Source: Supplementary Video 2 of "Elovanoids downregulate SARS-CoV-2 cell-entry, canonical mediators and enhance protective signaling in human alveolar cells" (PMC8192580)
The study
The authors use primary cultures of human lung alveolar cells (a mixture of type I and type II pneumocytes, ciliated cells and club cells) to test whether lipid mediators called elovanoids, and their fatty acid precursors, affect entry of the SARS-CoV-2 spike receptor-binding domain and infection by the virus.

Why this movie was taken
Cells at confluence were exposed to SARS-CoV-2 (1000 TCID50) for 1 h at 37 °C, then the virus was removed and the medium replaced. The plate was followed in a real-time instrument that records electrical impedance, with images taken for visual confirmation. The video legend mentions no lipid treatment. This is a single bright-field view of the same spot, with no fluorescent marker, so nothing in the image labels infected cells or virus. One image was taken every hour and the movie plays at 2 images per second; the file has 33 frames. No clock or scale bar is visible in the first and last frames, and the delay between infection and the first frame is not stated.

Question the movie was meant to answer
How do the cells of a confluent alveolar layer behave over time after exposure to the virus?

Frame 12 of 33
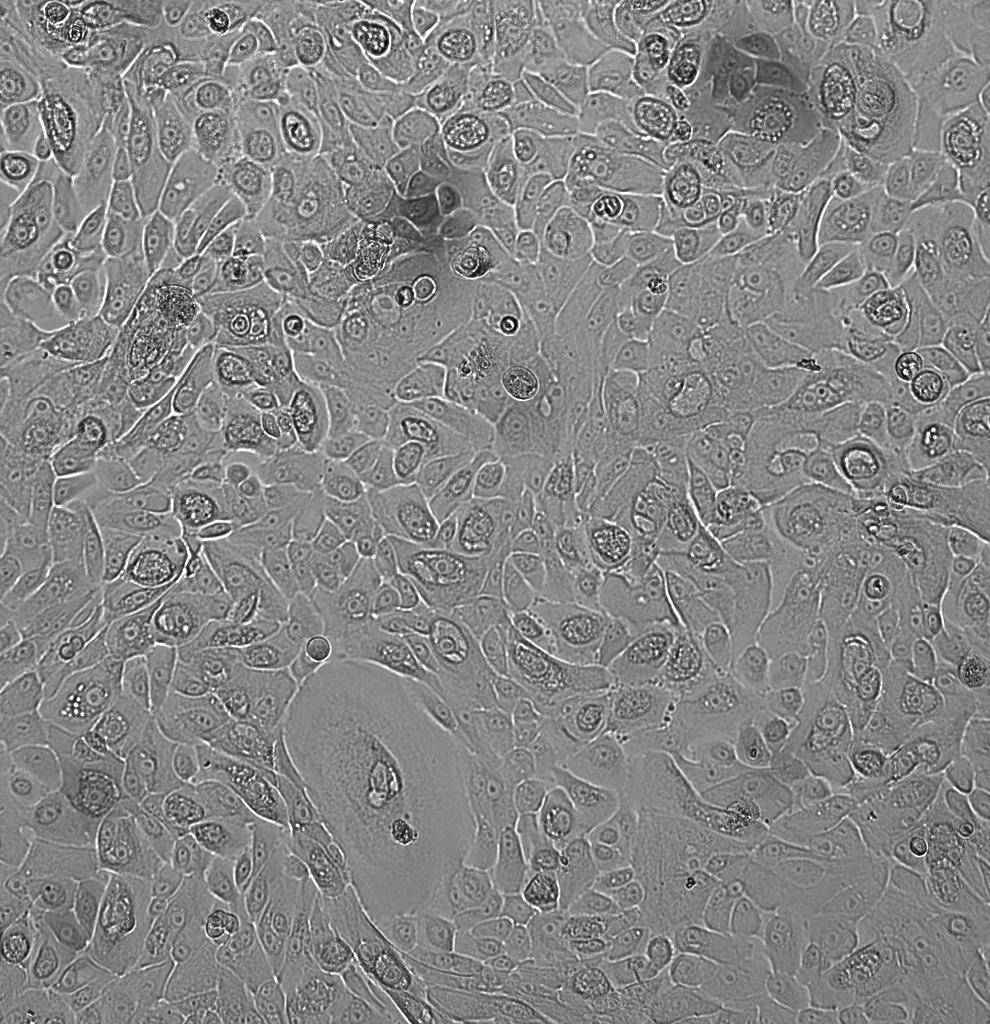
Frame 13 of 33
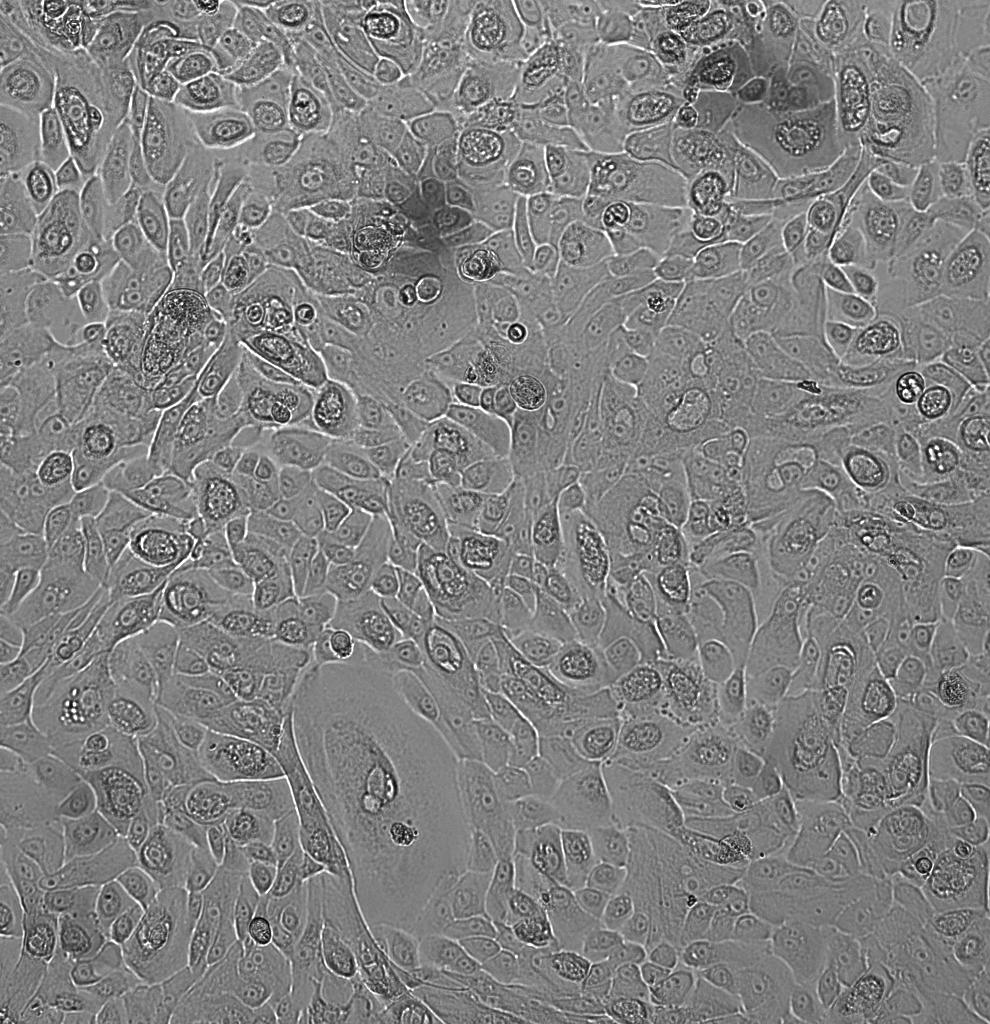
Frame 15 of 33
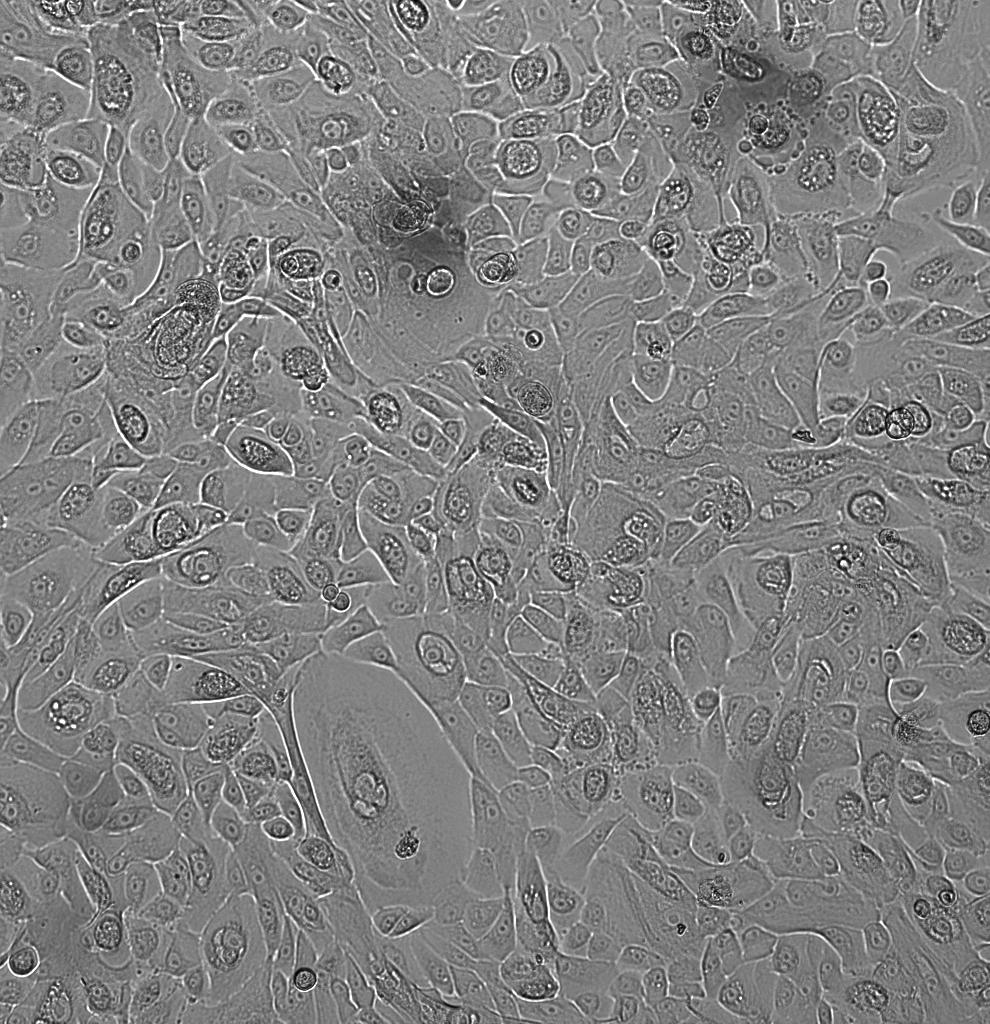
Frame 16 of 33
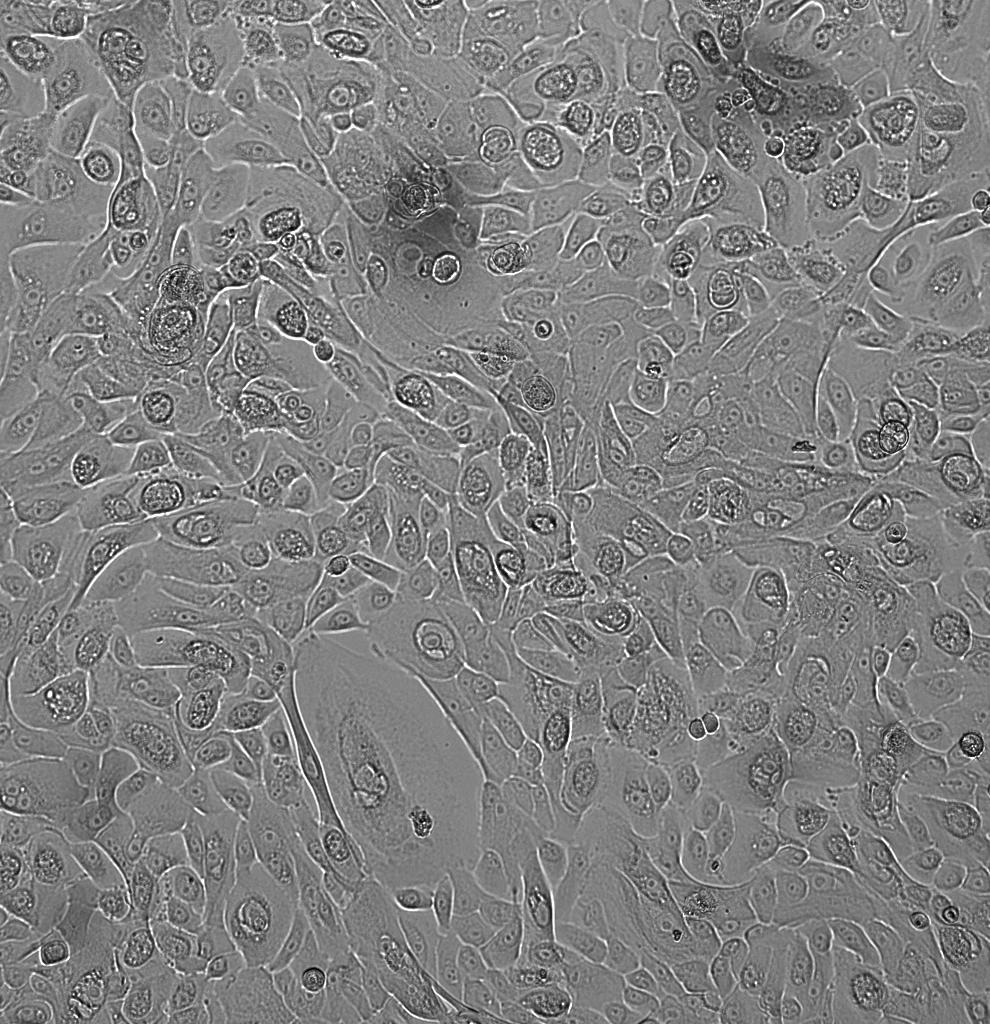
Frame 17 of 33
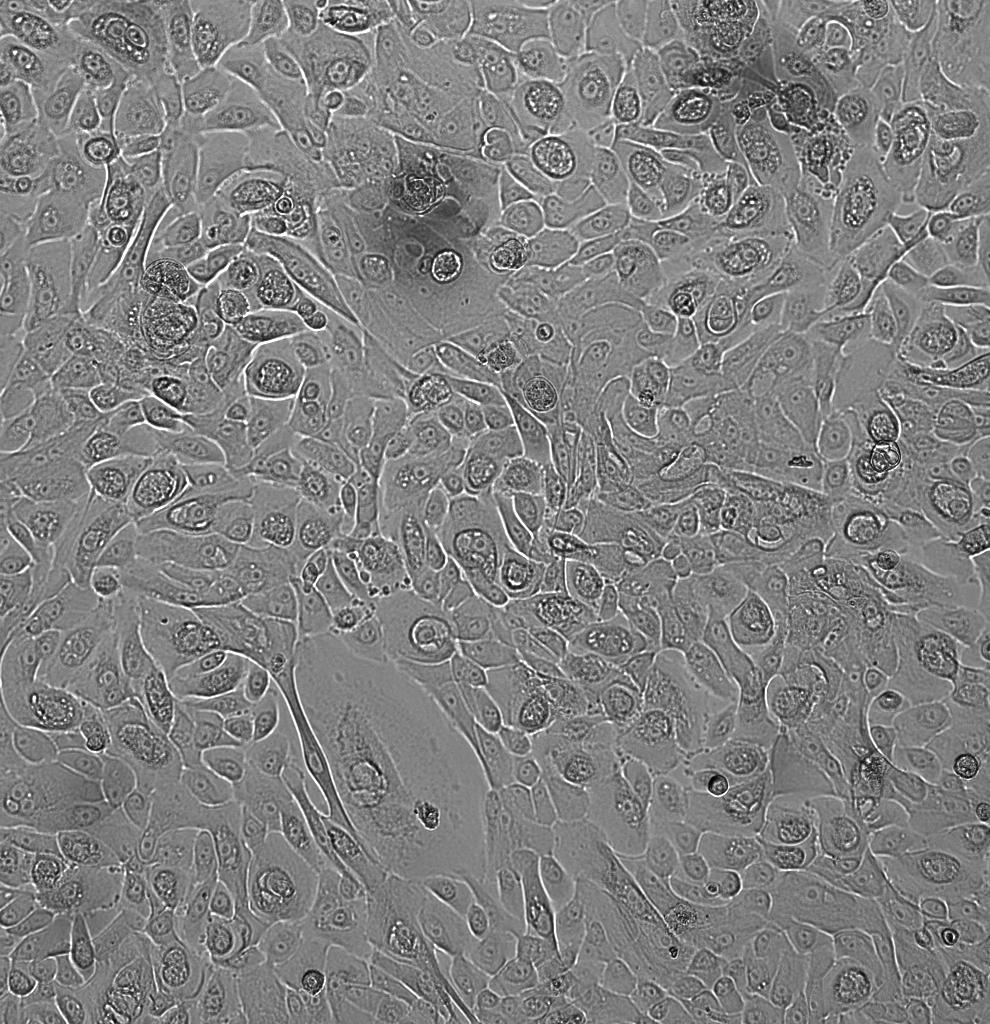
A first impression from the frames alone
The strand may be drawn out between the stationary giant cell and the moving sheet, loading the giant cell before it collapses. Seen: flank cells narrow into a band at the giant cell's left side from about frame 12, become a taut strand crossing it by frames 19-27, and the strand's upper part reaches farther toward the pale wedge by frames 26-27. The giant cell keeps its place while cells above it move upward, and it collapses between frames 27 and 28. Inference: flow past an anchored cell would stretch the cells that bridge the two and put tension on its adhesions. This would link three things the notes treat separately: the strand, the one-sided retraction at frames 20-22 and the collapse. Order in time does not prove cause, and a strand simply crawling over the giant cell would look similar.

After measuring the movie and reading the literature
Moving sheet stretches a cell across a giant
In one movie of a moving lung cell layer, one small cell was drawn into a thread as its two ends separated and came to lie across one giant cell, but whether the thread pulled on the giant cell or helped cause its collapse was not tested and cannot be read from the movie.

The claim that a strand loaded this giant cell before its collapse is untested: there is one strand and one collapse, no force marker, and no strand-free giant cell for comparison. What can be checked is how the strand formed and what it did.

A giant, thinly spread cell in a confluent lung cell layer shrinks to a dark granular ball between hourly frames 27 and 28. The strand is a single nucleated cell. At frame 13 it lies along the giant cell's left edge; by frame 27 it is a straight thread across it. It grew from 156 to 237 pixels. Its ends are on cells above and below the giant cell.

The sheet was already shearing here, left flank up and right flank down, by frames 4-8. At frames 12-16 the shear was strongest at the giant cell among 23 overlapping positions. That supports drawing-out by neighbours moving apart. Against shear as the whole cause, it had faded by frames 20-24 (20th of 24) while the strand lengthened from 189 to 233 pixels. Active elongation therefore remains possible. The giant cell was slow rather than stationary, rising about 56 pixels by frame 22.

The crossing is partly the giant cell's doing: its skirt appears beyond the strand between frames 17 and 18. The strand then shifts from 29 pixels left to 42 right of the giant's nucleus, which moves little. This suggests loose contact, but bright field cannot show which cell lies on top.

The collapse is an imperfect release test. For tension: the upper node had lagged behind a few neighbours; at collapse it stepped 22 pixels, matched in only 2 of 16 hourly steps; the lower end began to rise at 15-25 pixels per hour; the strand bent and was shorter by frame 29. Against loading of the giant cell: no shortening at frame 28, both ends on neighbours, and rim cells closing the gap would move them too. The 'one-sided retraction' is clearest as withdrawal of granular cytoplasm; texture cannot show whether the margin withdrew. The cell looked vacuolated beforehand, but a texture measure did not rise.

Thin threads also form in the one control movie, which lacks a comparable giant cell. The authors report the lifting, gap filling and earlier debris; the debris was there by about frame 5. Tethers between separating cells are known (PMC5862898). What remains is one unusual example, with causal loading at about 15%.

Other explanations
1. Strand loads the giant cell (reader's inference), about 0.15. For: at f22-26 the node rose 0-7 px/h corrected, slower than nearby patches (11-18 px/h raw, only 1-4 patches), as if held back; at collapse it stepped 22 px, the lower end began to rise (17, 25, 15 px/h), and the strand bent and shortened to 221 px by f29; the shrunken body lies against it. Against: rim cells also moved into the gap; no shortening at f28; ends are on neighbours; the nucleus was not dragged. A tense strand between neighbours would give the same signs without loading the giant cell.
2. Strand cell actively crawls or elongates, about 0.25. For: it lengthened when local shear was low (f20-24), and node and neighbours did not move alike at f22-26. Against: lower end held, and node matches neighbours at some times (f18-19, -14 vs -13.5 px raw).
3. Giant cell's skirt spreads under or over the strand: explains the first crossing, f17-18 (0 to 0.18). A component, not exclusive.
4. Collapse from infection, lysis or the debris named by the authors. For: vacuolated look; a smaller cell breaks into vesicles at about f18-22 with no such strand. Against: no infection label, no matched uninfected film; debris already on the cell by about f5, so not an immediate trigger.
5. Drift or focus: rejected as the cause of growth and opposite flow.

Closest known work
Nearest: PMC5862898 (passages opened): 4T1 tumour cells form thin tethers as a cell pulls away while keeping limited adhesion, with lengths tracked over time. Same: thread between separating cells. What is left as new: in lung cells, one whole nucleated cell drawn out and lying across a giant cell that then collapses (1 case).
PMC13469578 (passages opened): models of flow-driven stretch and holes in monolayers. Differs: no giant cell or strand.
PMC8384103 (passages opened): Spike/ACE2 syncytia grow, bubble and rupture. Differs: cell lines with proven fusion; here neither infection nor fusion is shown.
PMC3929719 (passages opened): imposed stretch detaches A549 alveolar cells. Differs: device stretch.
PMC11459176, PMC11378474: search openings only.

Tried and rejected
Whole-frame phase correlation was too noisy; a fixed dark blob was used for drift. Texture could not tell skirt from bare dish and did not confirm vacuolation. First node-versus-neighbour script failed; the rerun matched only 1-9 patches per interval, 2 at f27-28, so the release test is weak. The shear map came out against local shear as the whole cause: 20th of 24 windows at f20-24; its windows overlap, so ranks are descriptive. Several control crops showed no matching giant cell; two granular cells there at f51-52 persisted.

